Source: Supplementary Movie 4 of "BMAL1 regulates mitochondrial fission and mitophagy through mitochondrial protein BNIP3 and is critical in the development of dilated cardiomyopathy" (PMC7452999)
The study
The authors disrupt the core circadian clock gene BMAL1 in H7 human embryonic stem cells with CRISPR/Cas9 nickase, differentiate the cells into beating cardiomyocytes, and compare them with wild-type cardiomyocytes in structure, contraction, calcium handling and mitochondria.

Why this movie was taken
It shows mitochondria in BMAL1 knockout cardiomyocytes at about day 35 of differentiation; a companion movie shows wild-type cells. Cells were dissociated, replated in a confocal dish, and given an adenovirus carrying Cox8a-RFP for 24 h, then filmed within the next 24 h. Red is RFP targeted to the mitochondrial matrix; no other marker is described. Single panel, one channel, no labels. The derived cardiomyocytes can beat spontaneously. Frame interval, total duration and scale are not given.

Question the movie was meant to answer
What do the mitochondria look like in cardiomyocytes lacking BMAL1, how are they arranged, and do they change during filming?

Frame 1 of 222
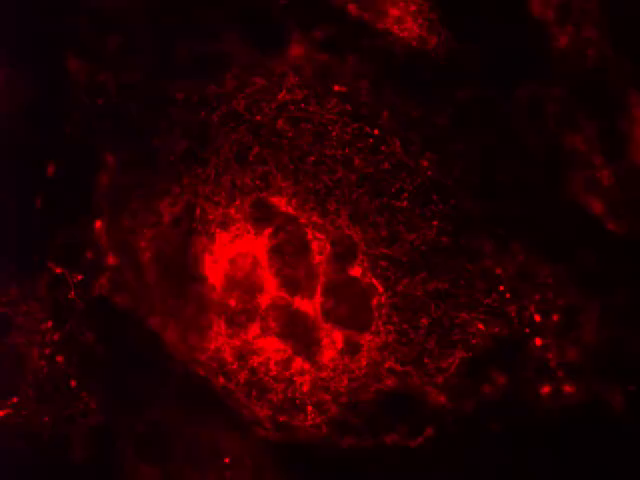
This spread cardiomyocyte lacks BMAL1, the transcription factor that drives the core clock, and its mitochondria are made visible by Cox8a-RFP, which is imported into the matrix. Import needs a membrane potential, so labelled organelles were energised when they took up the protein, but brightness does not measure current potential or ATP output. Heart cells normally rely on mitochondria to fuel myosin and calcium pumps, and keep the population healthy through fusion, fission, mitophagy and transport along microtubules. In mouse hearts, Bmal1 loss lowers expression of genes for mitochondrial biogenesis, fission and fusion (PMC4229239); the movie asks how the network looks and behaves in human cells.

At the start, the mitochondria are densest in the cell centre, packed around and between several rounded compartments that exclude the matrix marker. The larger ones are probably nuclei, though without a DNA stain some could be vacuoles. Away from the centre, the mitochondria thin out into fine, short, curved threads mixed with dots, and rounder bright bodies lie toward the edges. They form no clear rows like those between myofibrils in adult muscle, which fits the immaturity of stem-cell-derived cardiomyocytes as well as any knockout effect. The central mass is too dense and saturated to resolve single organelles. One frame cannot show beating, movement, fusion or fission.

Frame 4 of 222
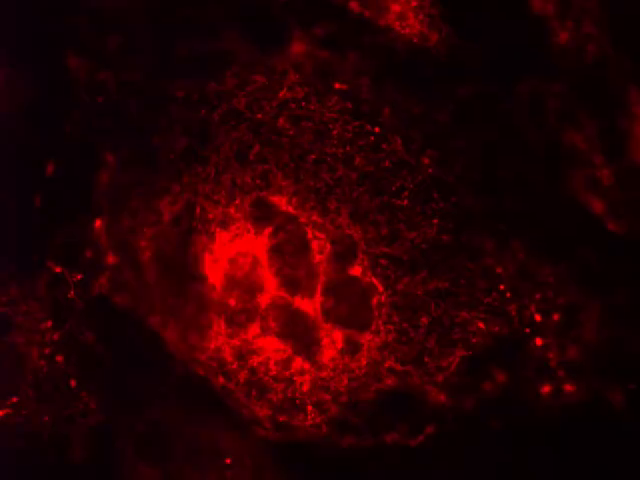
The thin cytoplasm on one side of the cell is pulled abruptly outward, toward the cell above it, carrying its mitochondria along. The shift comes in the last frame and is graded: the neighbour's labelled edge moves by about 7% of the width of the outermost compartment, the threads and dots in this cell's thin periphery by about 3%, and the perinuclear mass by less than 1%. The dense mass, the fine threads and the rounded bodies can all be matched one to one, with no clear fusion, fission or long-distance transport.

A shared, graded shift means the cytoplasm is being stretched, rather than each mitochondrion being moved along microtubules by motors. Because movement grows toward and into the neighbour and nothing here draws in toward the compartments, the pull probably comes from a contraction in or beyond that neighbour, passed through attachments between the cells, and this cell looks passive. One pull cannot show a rhythm, and without a frame interval, the stability of the network says nothing about whether BMAL1 loss slows mitochondrial remodelling.

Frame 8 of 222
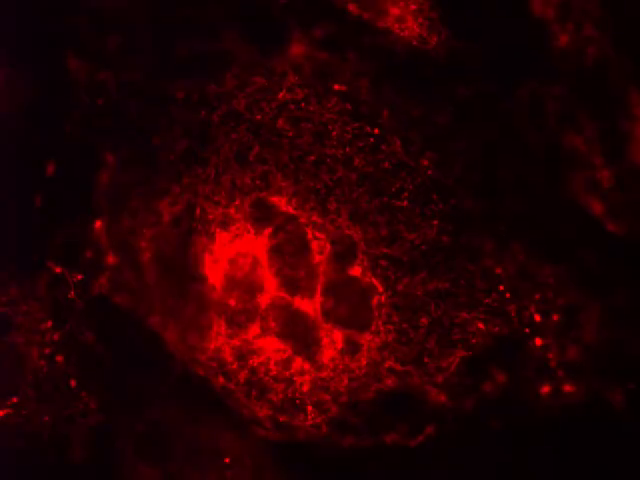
The pulled cytoplasm recoils toward the cell centre, as expected when a contraction in or beyond the neighbour lets go. The mitochondria hold their outward position for most of this interval, then, in the last frame, the peripheral threads and dots and the neighbour's edge together give back roughly three quarters of the displacement. The perinuclear mass and the dark compartments move far less than the periphery at both stages, so stage drift does not explain the shift.

An outward pull followed by a recoil fits organelles carried passively by an elastic cytoskeleton better than motors hauling each mitochondrion along its own microtubule. The outward stage took a single step and the return is still incomplete, as in a muscle twitch, where relaxation is slower than shortening. The movement is far larger than the variation between still frames, but one cycle does not yet make a rhythm. The individual threads remain recognisable, with no clear fusion, fission or redistribution, so the network is being stretched slightly rather than remodelled.

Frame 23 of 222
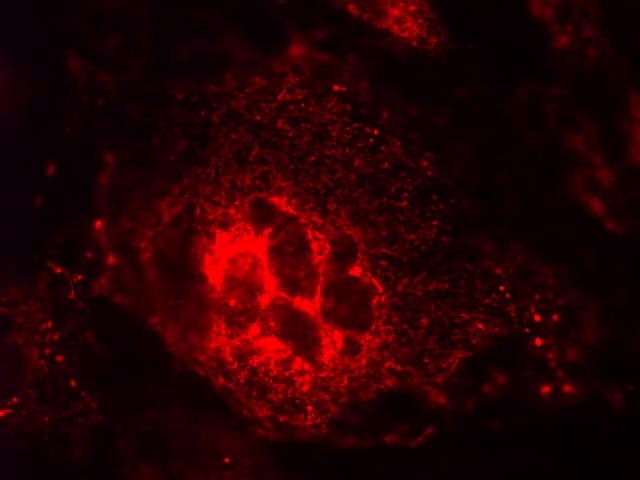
The cytoplasm finishes relaxing, then the network rests. The peripheral mitochondria and the neighbour's edge, still displaced slightly outward at first, settle back in ever smaller steps and are almost home by the last frame. The mass around the dark compartments, the thin strands squeezed between them and the rounded bodies near the edges keep their places, with no clear transport, fusion or fission. The fine peripheral mitochondria look crisper and more thread-like only in the last frame, all across the cell at once; that is better explained by a refresh of image detail than by fragments joining into threads.

A sudden pull followed by a decelerating return is the time course expected of a contraction with viscoelastic recovery, which supports a beat in or beyond the neighbour. No second pull arrives in this interval, so if the cells beat, they are in the quiet phase. Cytoskeletal tethering and crowding probably help hold the organelles in place, but without the time scale, this stillness cannot be attributed to BMAL1 loss.

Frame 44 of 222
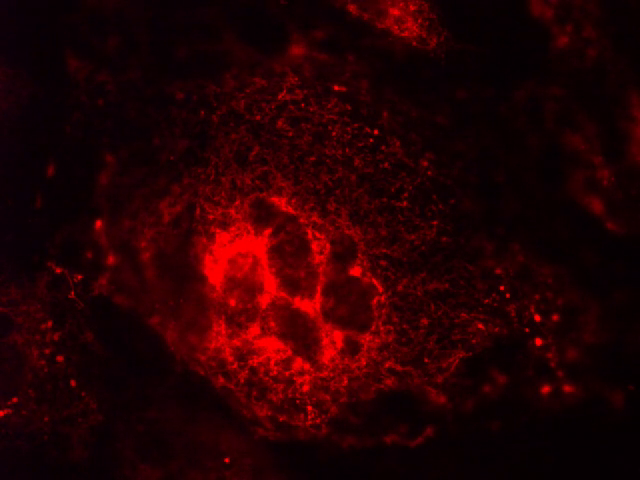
The mitochondrial network is still holding its arrangement, with no pull from the neighbour, directed transport, fusion or fission. The strands squeezed between the dark compartments, the tangled threads below them and the rounded bodies near the edges keep their shapes and neighbours throughout. Because even the fine, loosely packed peripheral threads stay in place, crowding alone cannot explain the stillness. Anchoring to the cytoskeleton probably contributes, or the interval may be too short for motors to carry them a visible distance.

The matrix signal may be slightly weaker in the dense mass, but the organelles neither swell nor break up. Any fading is more likely bleaching of RFP than loss of membrane potential, since matrix protein already imported generally stays inside after depolarisation. The early pull does not recur here, so if it belongs to a beat, the rest between beats lasts at least this long.

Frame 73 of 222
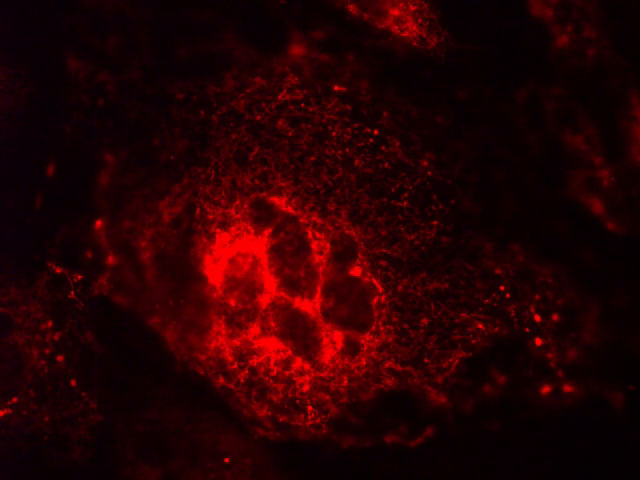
The mitochondrial network again holds still. The threads below the compartments, the strands between them and the rounded peripheral bodies keep their shapes and neighbours, with no clear beat, transport, fusion or fission. Labelled mitochondria in the adjoining cells stay in place too. A contraction spreading through the culture, or a neighbour tugging on this cell, should displace organelles on both sides of the border, so neither is evident here, although a brief twitch between the sampled moments could be missed.

The compartments that exclude Cox8a-RFP neither swell, shrink nor merge, which fits nuclei or stable vacuoles equally well. The matrix signal shows no clear further loss, so the slight fading I suggested earlier is not supported as a trend, though saturation in the dense mass could hide a small decline. The network is structurally stable at this time scale, but that does not reveal how well these BMAL1-deficient mitochondria respire.

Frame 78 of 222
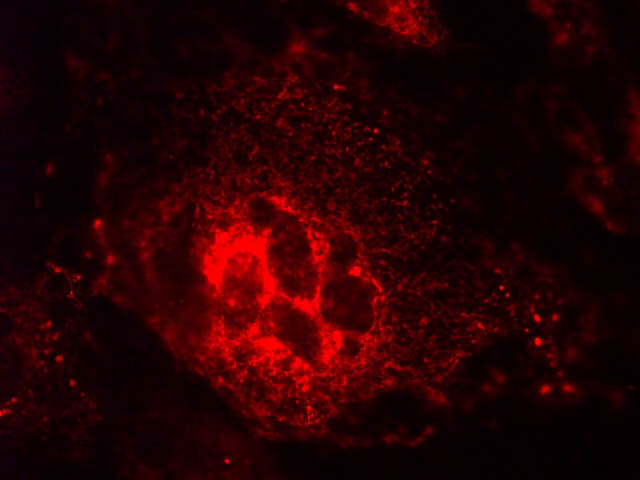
A second pull arrives: in the last frame, the thin periphery and the labelled edge of the cell above jump outward together, in the same direction as the first time. The neighbour's edge moves by about 4% of the outermost compartment's width and this cell's thin periphery by about 1%, while the compartments and the mass around them share almost none of this outward movement. The pull is weaker than the first and comes 74 frames after it. A recurrence with the same direction and the same gradient makes spontaneous beating in or beyond the neighbour likely, with this cell stretched passively. A tiny sideways step of the whole field in the same frame is probably stage movement.

The strands between the compartments, the tangled threads below them and the bright bodies at the far edge keep their shapes and neighbours, with no fusion, fission or directed transport. The dense mass still arcs around one compartment while others have only thin rims, so this uneven crowding is a lasting feature of the cell, probably reflecting thicker cytoplasm there. Whether BMAL1 loss contributes to the crowding, or to the weaker second pull, cannot be judged from this cell alone.

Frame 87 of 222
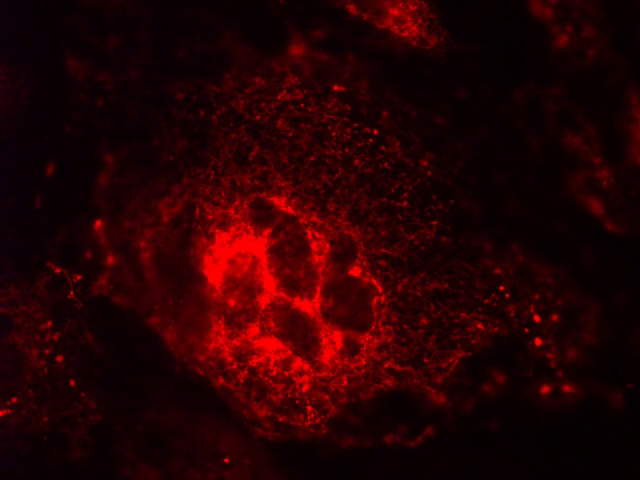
The pulled cytoplasm relaxes again. The outermost threads and dots and the neighbour's edge hold their outward position, ease part of the way back, then return close to rest in the last frame, while the mitochondria pressed between the compartments hardly move. This repeats the sequence seen after the first pull, a one-step stretch and a slower recoil over the thin cytoplasm, as expected when the tissue in or beyond the neighbour contracts and lets go.

The mitochondrial network stays structurally stable through this strain, with no clear fusion, fission or directed transport. In the thin cytoplasm beyond the compartments, the separate dots stay dots and the short threads beside them stay threads. This mixture is therefore a lasting state of the cell, not fragmentation in progress; the dots are probably short mitochondria or threads seen end-on.

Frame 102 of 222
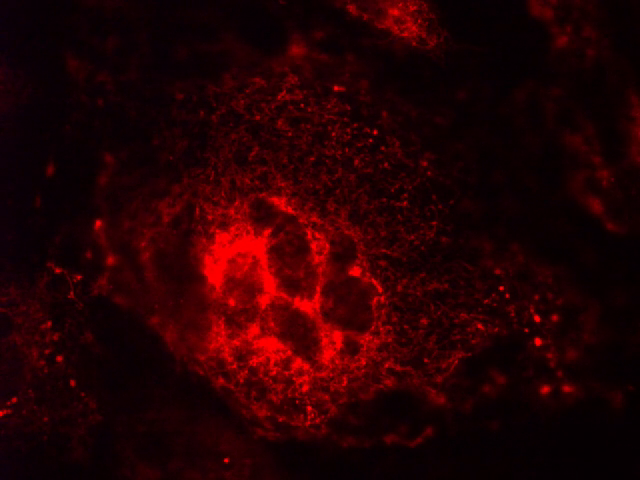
The mitochondrial network is at rest between pulls and keeps its structure, with no clear fusion, fission or directed transport. The peripheral threads and dots settle the last small distance back and then stay there, so the inward shift I noted last time was the end of a relaxation.

In the meshwork below the large compartments, short mitochondria curve around several small, dark, rounded spaces, and these spaces persist throughout. They are probably small vacuoles or lipid droplets that the mitochondria pack around, though gaps in the mesh would look similar without a membrane or lipid marker. In heart cells generally, contact with lipid droplets can supply fatty acids for oxidation, but this movie cannot show such exchange. The persistence of these fine arrangements points to a locally constrained network, not to a measured effect of BMAL1 loss.

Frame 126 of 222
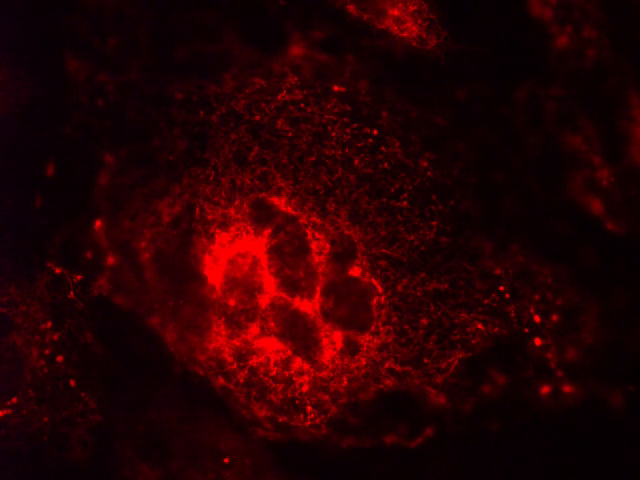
The mitochondrial network did not visibly change over this interval. The perinuclear mass, the strands wedged between the compartments, the short thread hugging the rim of the outermost compartment and the small dark spaces in the meshwork below all persist, with no beat, directed transport, fusion or fission evident.

The compartments are not equally dark. The one under the dense arc carries a steady, diffuse matrix signal, and the others show faint mottling. This is probably blurred light from mitochondria lying above or below them, although RFP that failed to be imported could also spread evenly into a nucleus. The mottling fits overlying mitochondria better, so they probably wrap the compartments in depth as well as around their edges, which would help wedge the central network in place. That crowding could explain the stillness here without any effect of BMAL1 loss, and it does not settle whether the compartments are nuclei or vacuoles.

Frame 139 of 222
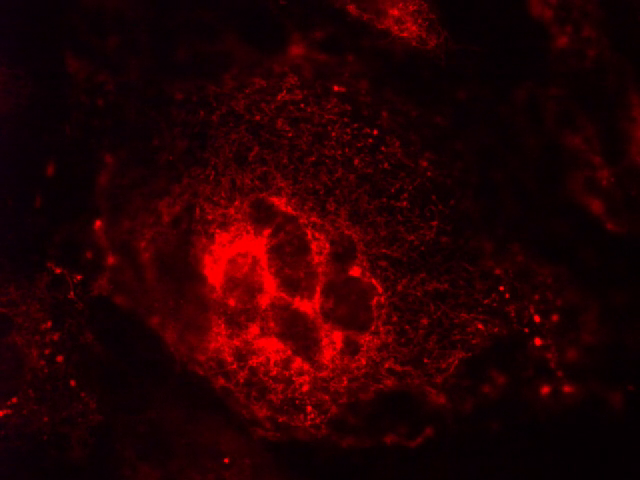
The mitochondrial network holds its arrangement again, with no clear beat, directed transport, fusion or fission. The arc of packed mitochondria, the strands between compartments and the curled threads below them keep their shapes and neighbours. The cell's straight flank beside the dark gap neither retracts nor advances, so this side of the cell shows no sustained shortening or spreading that would drag the organelles with it.

The matrix signal is slightly weaker by the end, by about 3% in the hazy cytoplasm between the arc and that flank and by as much in a neighbouring cell, while the threads remain intact. The loss comes mostly in small steps and undoes a similar rise just before this interval, so fluctuation in the imaging explains it better than steady RFP bleaching, although a slow fade underneath remains possible. The mitochondria in the haze were never resolved as threads, probably because they lie outside the focal plane. The dimming therefore gives no evidence of mitochondrial loss or depolarisation, or of an effect of missing BMAL1.

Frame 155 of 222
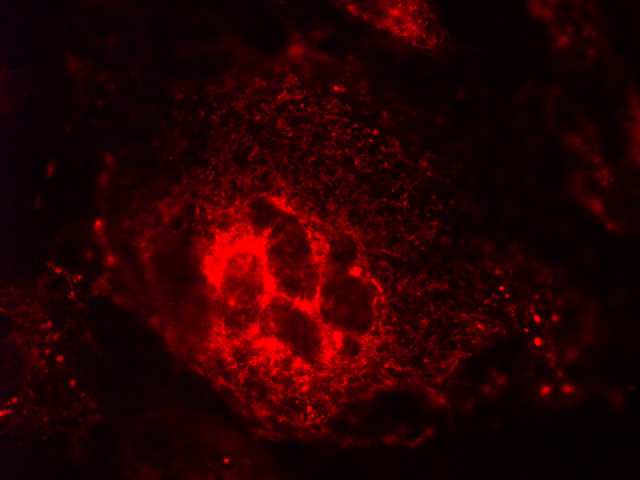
The mitochondrial network did not visibly remodel over this interval: the packed arc, the small loop wedged between two compartments and the thread along the outermost compartment keep their shapes and neighbours, with no clear beat, transport, fusion or fission. The hazy cytoplasm shows no convincing further dimming, so the slow fading I left open is still unproven.

The compact bright body beside that thread also stays put, neither joining it nor breaking up. It could be a rounded mitochondrion or a tight cluster of several. It could also be a mitochondrion already taken into a lysosome by mitophagy, because many red fluorescent proteins remain bright in acid. The same uncertainty applies to the rounded bodies near the cell edges. Without a lysosomal or outer-membrane marker, their persistence shows neither active mitophagy nor a block in it, so it cannot be tied to BMAL1 loss.

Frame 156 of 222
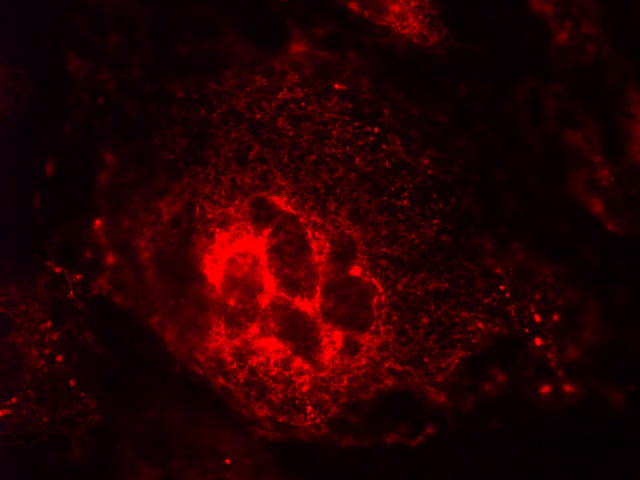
A third pull stretches the thin cytoplasm outward in a single frame step, carrying its mitochondria with it. The short bright rod and the dots in the upper periphery move away from the compartments together by about 2% of the outermost compartment's width, and the labelled edge of the cell above moves the same way by about 7%. The compact body beside the outermost compartment and the central arc barely move. This gradient argues against stage drift and against motors hauling mitochondria one by one.

The pull comes 78 frames after the second, which itself came 74 frames after the first, with the same direction and the same gradient each time. That makes rhythmic beating very likely. Because movement is greatest in and beyond the neighbour and nothing draws in toward this cell's own compartments, the contracting source probably lies there; this cell's own contraction is not evident.

The peripheral threads also look crisper, but that is probably refreshed image detail: they keep their neighbours, with no clear fusion or fission.

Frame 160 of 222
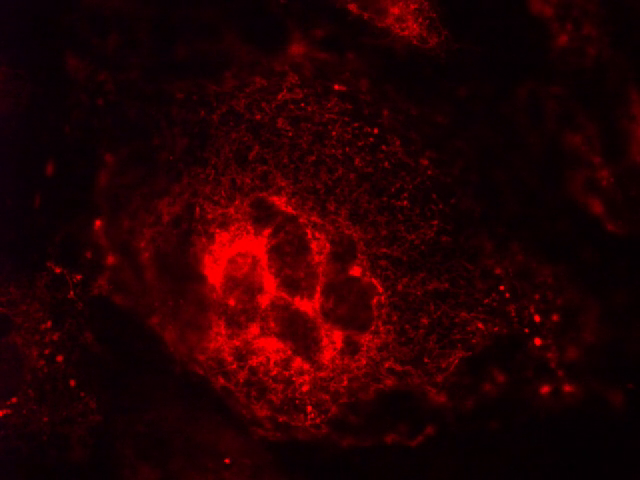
The thin cytoplasm in the upper periphery recoils toward the compartments, reversing about half of the outward pull I described last time. Its mitochondria hold their position for most of the interval. In the last frame the short rod and the nearby dots sit inward together, and the labelled edge of the cell above has given back more than half of its shift, while the central arc and the compact body beside the outermost compartment hardly move.

Outward movement, a hold and then a slower return is the same sequence that followed the two earlier pulls, and fits a local elastic strain better than motor transport. It is what relaxation of a contracting neighbour, or of cells beyond it, would produce if the two cells are attached.

The peripheral threads and dots keep their neighbours, with no clear fusion or fission, so the strain leaves the network's structure unchanged.

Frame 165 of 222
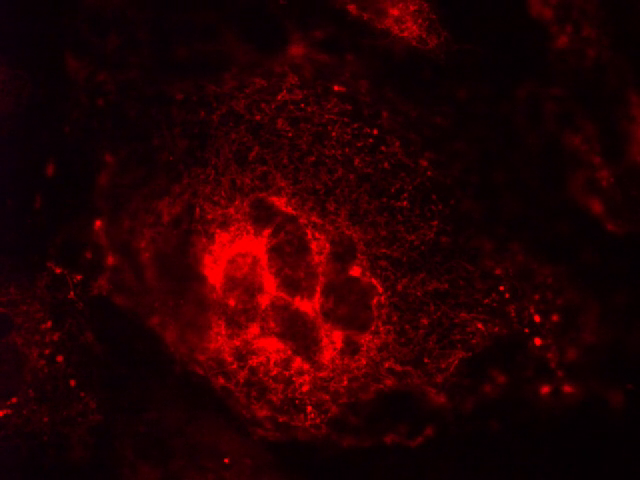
The peripheral cytoplasm completes its relaxation. In the last frame the upper rod and nearby dots, and the neighbouring cell's labelled edge, return close to their resting places, ending the third cycle of pull and recoil. The mitochondrial network did not visibly remodel: it was stretched and released without fusion or fission.

The compartment beneath the dense arc contains a faint, curved strand of matrix signal that keeps its shape throughout. A persistent strand fits mitochondria lying above or below the compartment better than marker spread through its interior, supporting my earlier idea that mitochondria wrap these compartments in depth. It still does not tell us whether the compartment is a nucleus or a vacuole, or whether losing BMAL1 affects this arrangement.

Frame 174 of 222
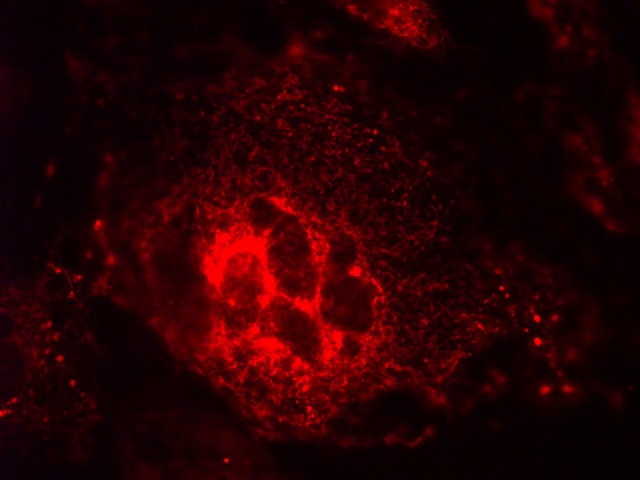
The mitochondrial network did not visibly remodel over this interval. The packed arc, the strands between compartments and the curled threads below them keep their shapes and neighbours. The rod and dots in the upper periphery settle the last small distance and then rest. Earlier pulls came more than 70 frames apart, so this quiet is the expected gap between beats.

A small cluster of bright dots near the cell's lower edge also holds together, neither dispersing nor joining into a thread. If these are separate mitochondria, they have stayed close without visible fusion, which in cells generally requires mitofusins on touching outer membranes and then OPA1 on the inner ones. They could equally be parts of one folded mitochondrion crossing the focal plane. Matrix RFP alone cannot distinguish these, so the cluster is not evidence of a fusion defect caused by BMAL1 loss.

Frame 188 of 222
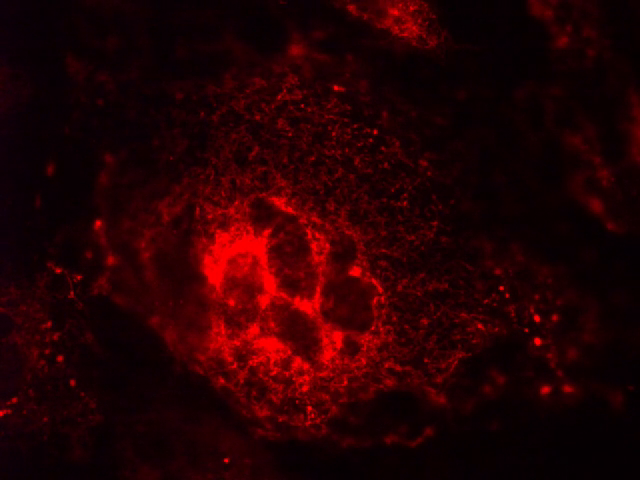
The mitochondrial network did not visibly remodel over this interval. The packed arc, the strands between compartments and the tangled threads below them keep their shapes and neighbours. The upper rod and dots also hold position, as they did in the rests after the first two pulls.

The threads below the compartments have not broken into beads or swollen into rings, even this late in the filming. In other cells, strong illumination can generate reactive oxygen species that fragment or swell mitochondria, and a sustained calcium overload can do the same. Neither kind of damage is evident here, so the mixture of threads and dots is unlikely to have been produced by the imaging itself. It could still reflect replating, adenoviral expression, immaturity or BMAL1 loss, which only comparison with wild-type cells can help separate.

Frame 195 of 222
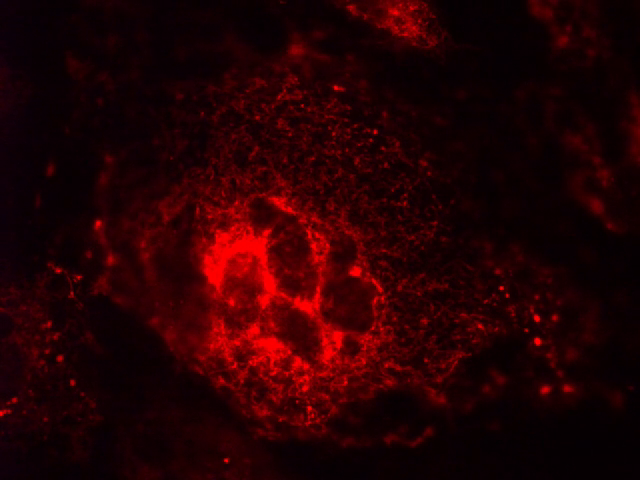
The mitochondrial network did not visibly remodel over this interval, and no new pull arrives. The strands wedged between the compartments, the compact body and the thread along the outermost rim keep their shapes and neighbours, as do the curled threads below.

The compartments also keep their outlines and the narrow spaces between them. In beating cardiomyocytes generally, shortening myofibrils can deform nuclei and squeeze the organelles around them, so a strong contraction through this cell's centre should have distorted the cluster. Even the three pulls so far moved the centre by less than 1% of a compartment's width, which supports a source in or beyond the neighbour rather than in this cell.

The diffuse signal looks slightly weaker in the last frame, in neighbouring cells as well as here, while the threads stay intact. Such a shared change is more likely to come from imaging than from a loss of matrix protein in this cell, and gives no evidence of an effect of BMAL1 loss.

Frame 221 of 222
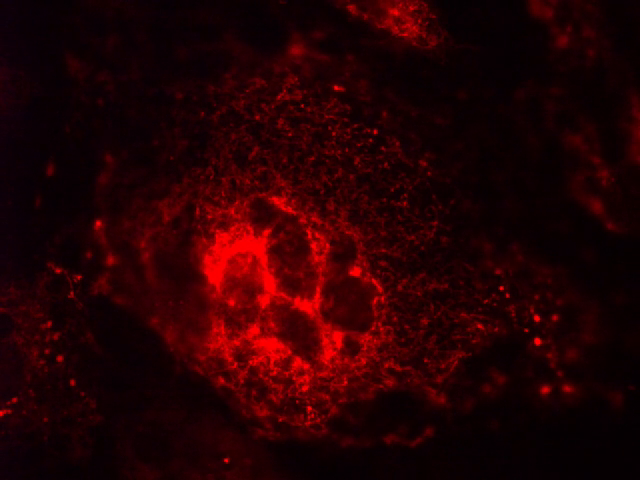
The mitochondrial network did not visibly remodel over this last interval: the packed arc, the strands between the compartments and the curled threads below keep their shapes and neighbours. The compact body still sits apart from the thread along the outermost rim. No fourth pull arrives in the 65 frames since the third, but the earlier gaps were 74 and 78 frames, so the movie ends before one is due.

By the end of filming, this BMAL1-deficient cell has shown a lasting layout: mitochondria crowded around the compartments, and short threads mixed with dots in the thin cytoplasm. A stable outline does not mean that exchange has stopped. Mitochondria in other cells can fuse briefly, share matrix protein and separate again with little change in shape, and RFP filling every organelle would hide this; photoactivating the marker in a few of them would reveal it. Whether BMAL1 loss shortened, crowded or slowed these mitochondria depends on wild-type cells, more knockout cells and a known time scale.

